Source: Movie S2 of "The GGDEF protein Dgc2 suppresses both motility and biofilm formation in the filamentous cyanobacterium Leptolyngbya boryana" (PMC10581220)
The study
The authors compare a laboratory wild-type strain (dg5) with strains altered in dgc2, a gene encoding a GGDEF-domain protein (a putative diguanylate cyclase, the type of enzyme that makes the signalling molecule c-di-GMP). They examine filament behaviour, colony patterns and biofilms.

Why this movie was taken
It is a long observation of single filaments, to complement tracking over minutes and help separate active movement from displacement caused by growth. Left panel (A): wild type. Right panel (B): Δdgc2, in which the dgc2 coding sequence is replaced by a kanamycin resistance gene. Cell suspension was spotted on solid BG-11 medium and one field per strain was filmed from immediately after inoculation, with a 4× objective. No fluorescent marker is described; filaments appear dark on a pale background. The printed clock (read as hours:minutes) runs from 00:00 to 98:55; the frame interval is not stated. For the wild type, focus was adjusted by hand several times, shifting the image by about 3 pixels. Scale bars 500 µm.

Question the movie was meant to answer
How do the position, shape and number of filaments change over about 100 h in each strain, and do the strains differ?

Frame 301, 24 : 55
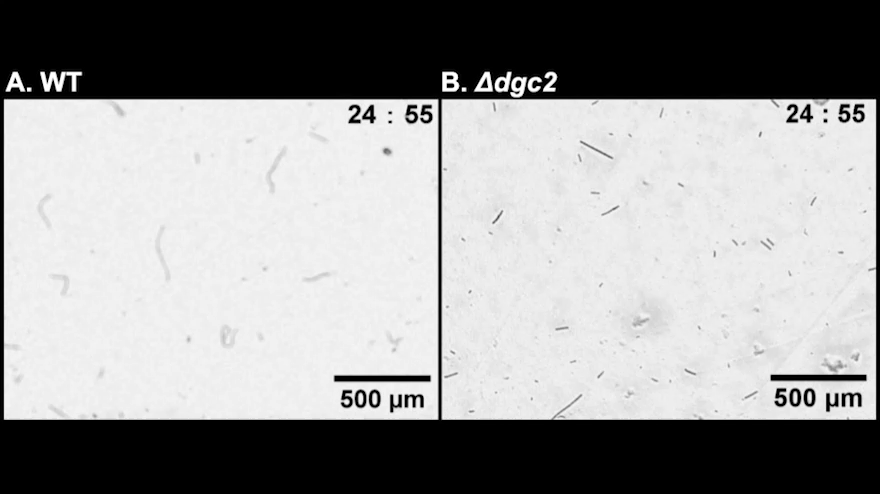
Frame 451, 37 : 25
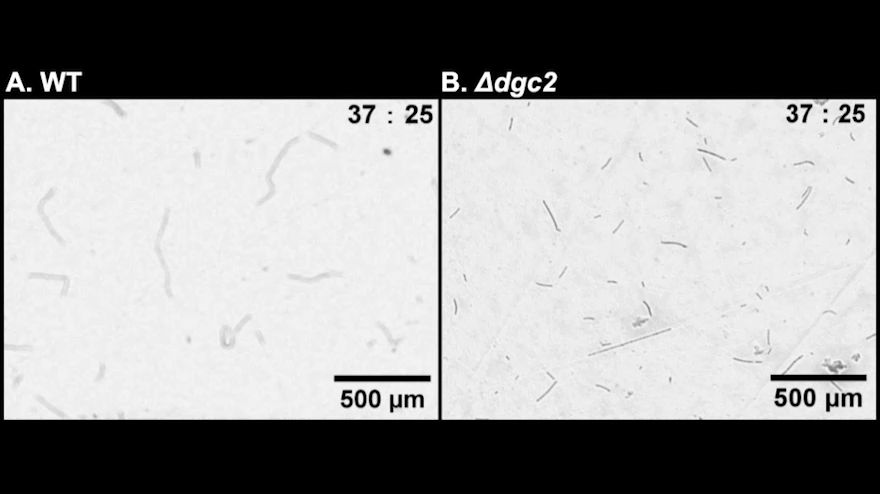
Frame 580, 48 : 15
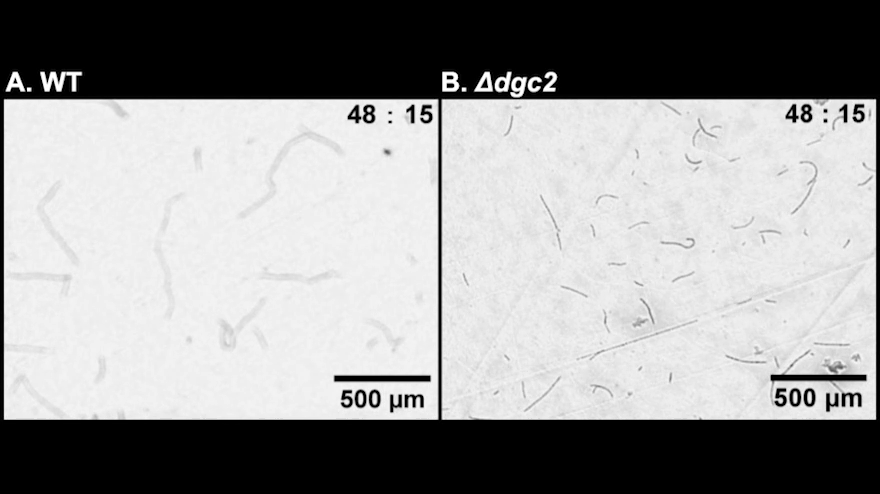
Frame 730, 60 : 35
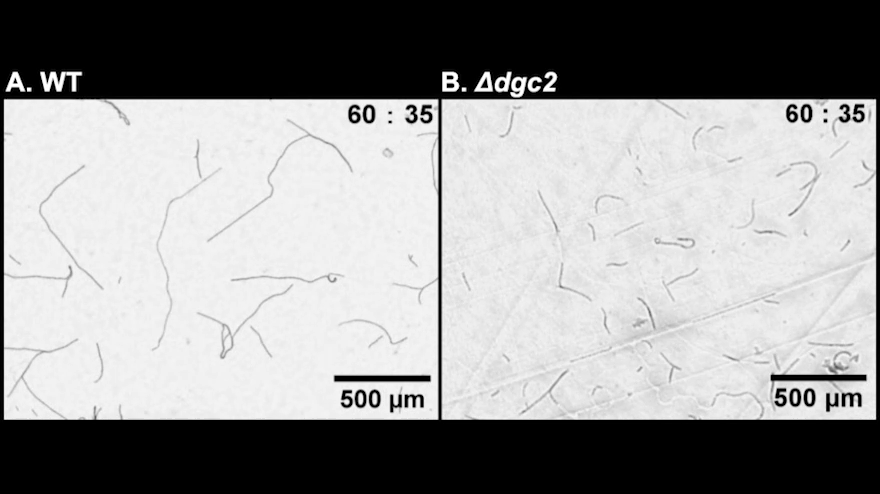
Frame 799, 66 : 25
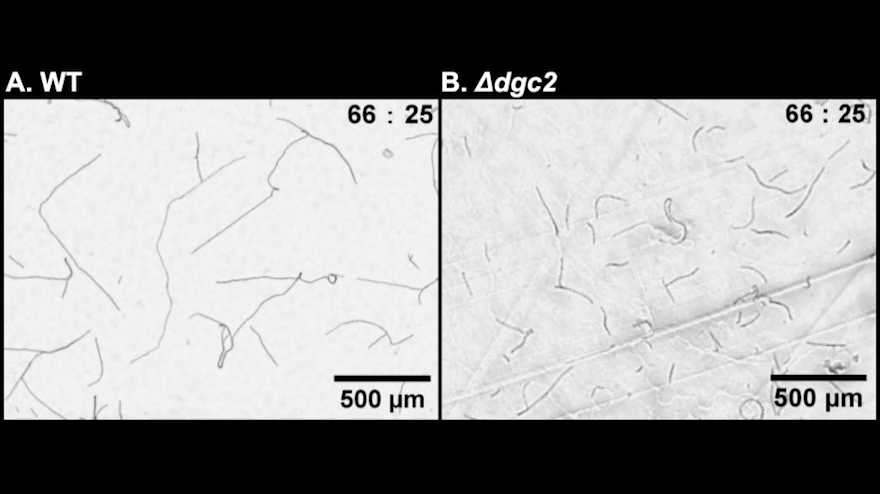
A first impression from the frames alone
Breakage or short-fragment production may itself depend on Dgc2, resembling hormogonium-like dispersal. Followed wild-type filaments elongate to well over 1 mm with no clear break. In Δdgc2, resting filaments split (about 41:45, 47:05, 51:25), pieces glide off, and the first mobile phase is filled with short filaments. In other filamentous cyanobacteria, short motile hormogonia are a dispersal stage. That Δdgc2 enters a comparable programme is a guess. Gliding stress could instead snap filaments, and this field also started with shorter ones.

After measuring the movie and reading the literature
Gliding mutant filaments break; wild-type breaks not seen
In one filmed field per strain, three filaments lacking Dgc2 broke four times and no clear break was seen in the wild type, but the difference is too small to be sure of and nothing shows that the breaks are a programmed dispersal stage.

Do filaments lacking Dgc2 break by a dispersal programme, like the hormogonia of other cyanobacteria? The tests that would answer this, replicate fields and a non-gliding Δdgc2 strain filmed for days, are not in the supplied movies. What can be checked is whether breaks occur.

They do: four breaks in three filaments, in one Δdgc2 field. One filament, followed from 36.5 h, shortened with an overlap at about 42 h and became two. A second, about 260 µm long, parted at 46:55-47:05 and both pieces glided. A third, over 500 µm long, bowed out at 51:25 and lost its middle piece. It had already parted at about 40:45 at rest: a zone of double absorbance began at zero width, widened, and a free end splayed out. A fifth candidate was two filaments meeting.

In the one wild-type field no separation was seen. Two stubs that resemble broken ends have about twice the parent's absorbance, as a hairpin fold would, though paired free ends would look alike. Wild type was out of focus until about 49 h, so the comparison leans on the later part.

The strain difference is weak. Over 38-65 h there were four breaks in about 189 mm·h of Δdgc2 and none in about 157 mm·h of wild type (exposure): about p = 0.09 if independent, 0.16 by filament. Rising piece number in Δdgc2 includes filaments gliding into view.

Results against a programme: breaks spread over about 11 h, in three filaments; several long resting filaments stayed whole; in Movie S1 isolated pieces are longer in Δdgc2 (median 101 µm, n = 12) than in wild type (24 µm, n = 19) or the complemented strain (28 µm, n = 12), a small, biased sample; hpsE is unchanged in Δdgc2. In its favour, pilA and hmpF are raised, but these are motility genes.

My preferred reading, about 50%, is mechanical: growth and opposed ends in stuck filaments. It too has evidence against it: one break began with no visible glide, and all four lie in or near the paper's low-motility phase of hours 40-60. The cause is therefore inferred, not shown.

The source text read, Fig. S3 and Fig. S12 do not report breakage. Buckling of long gliding filaments and programmed fragmentation in Nostoc are known. What is left is a small, unreplicated observation.

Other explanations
(a) No real strain difference in breakage per length, about 30%. FOR: 4 against 0 at similar exposure (about 0.09; about 0.16 by filament), one field each, wild type defocused until about 49 h, stubs that could hide breaks. AGAINST: wild-type piece number flat, no visible separation.
(b) Loss of Dgc2 weakens junctions or changes slime and confinement, independently of gliding, about 12%. FOR: 1 of 4 breaks began at rest. AGAINST: motility and Dgc2 loss are inseparable here.
(c) Programmed, hormogonium-like fragmentation, about 8%. FOR: pilA and hmpF transcripts raised in Δdgc2; breaks in the less motile phase, with pieces of 2 filaments then gliding off. AGAINST: hpsE unchanged in Δdgc2; breaks spread over about 11 h, in only 3 filaments; short filaments were present from the start. In S1 isolated-piece medians are 101 µm in Δdgc2 (n = 12), 34 µm in dgc2- (n = 18), 24 µm in wild type (n = 19) and 28 µm in the complemented strain (n = 12), opposite to the prediction for Δdgc2; one frame, clumps and edge-touching filaments excluded, debris possible.
(d) Meeting or crossing filaments mistaken for breaks: 1 of 5 candidates; for breaks 1, 2 and 4 one continuous filament was followed beforehand.

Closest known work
Nearest: PMC12286601 (opened, passages): long gliding Fluctiforma filaments, almost all over 400 µm, buckle and form plectonemes as ends lose coordination. Same: opposed-end mechanics in long filaments. Differs: breakage was not in the passages returned.
PMC6495340 (opened, passages): Nostoc punctiforme hormogonia become shorter by fragmentation. Same: short motile filaments. Differs: induced programme in a heterocyst-forming species.
PMC10581220 (opened; source): same movie, motility and motility genes, no breakage.
PMC8794177 (opened, passages): Phormidium filaments cut with a rotating knife before assays; no spontaneous breakage in the passages.
PMC11178357 (search result only, not opened): self-buckling.
Left as new: only the observation of four breaks in three Δdgc2 filaments, one starting at rest.

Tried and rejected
Wild-type stubs first taken for broken ends; about double absorbance favours hairpins but does not prove them. The '7' object first taken for a break; two filaments meeting. Length measurements that included border or clock text were replaced by a cropped version. At the lower threshold 11 the Δdgc2 field starts with 29 pieces, mainly faint background. A misplaced kymograph of event 2 was redone. Dark beads along filaments, possible preset break sites, were left untested: at this resolution they may be sampling patterns.

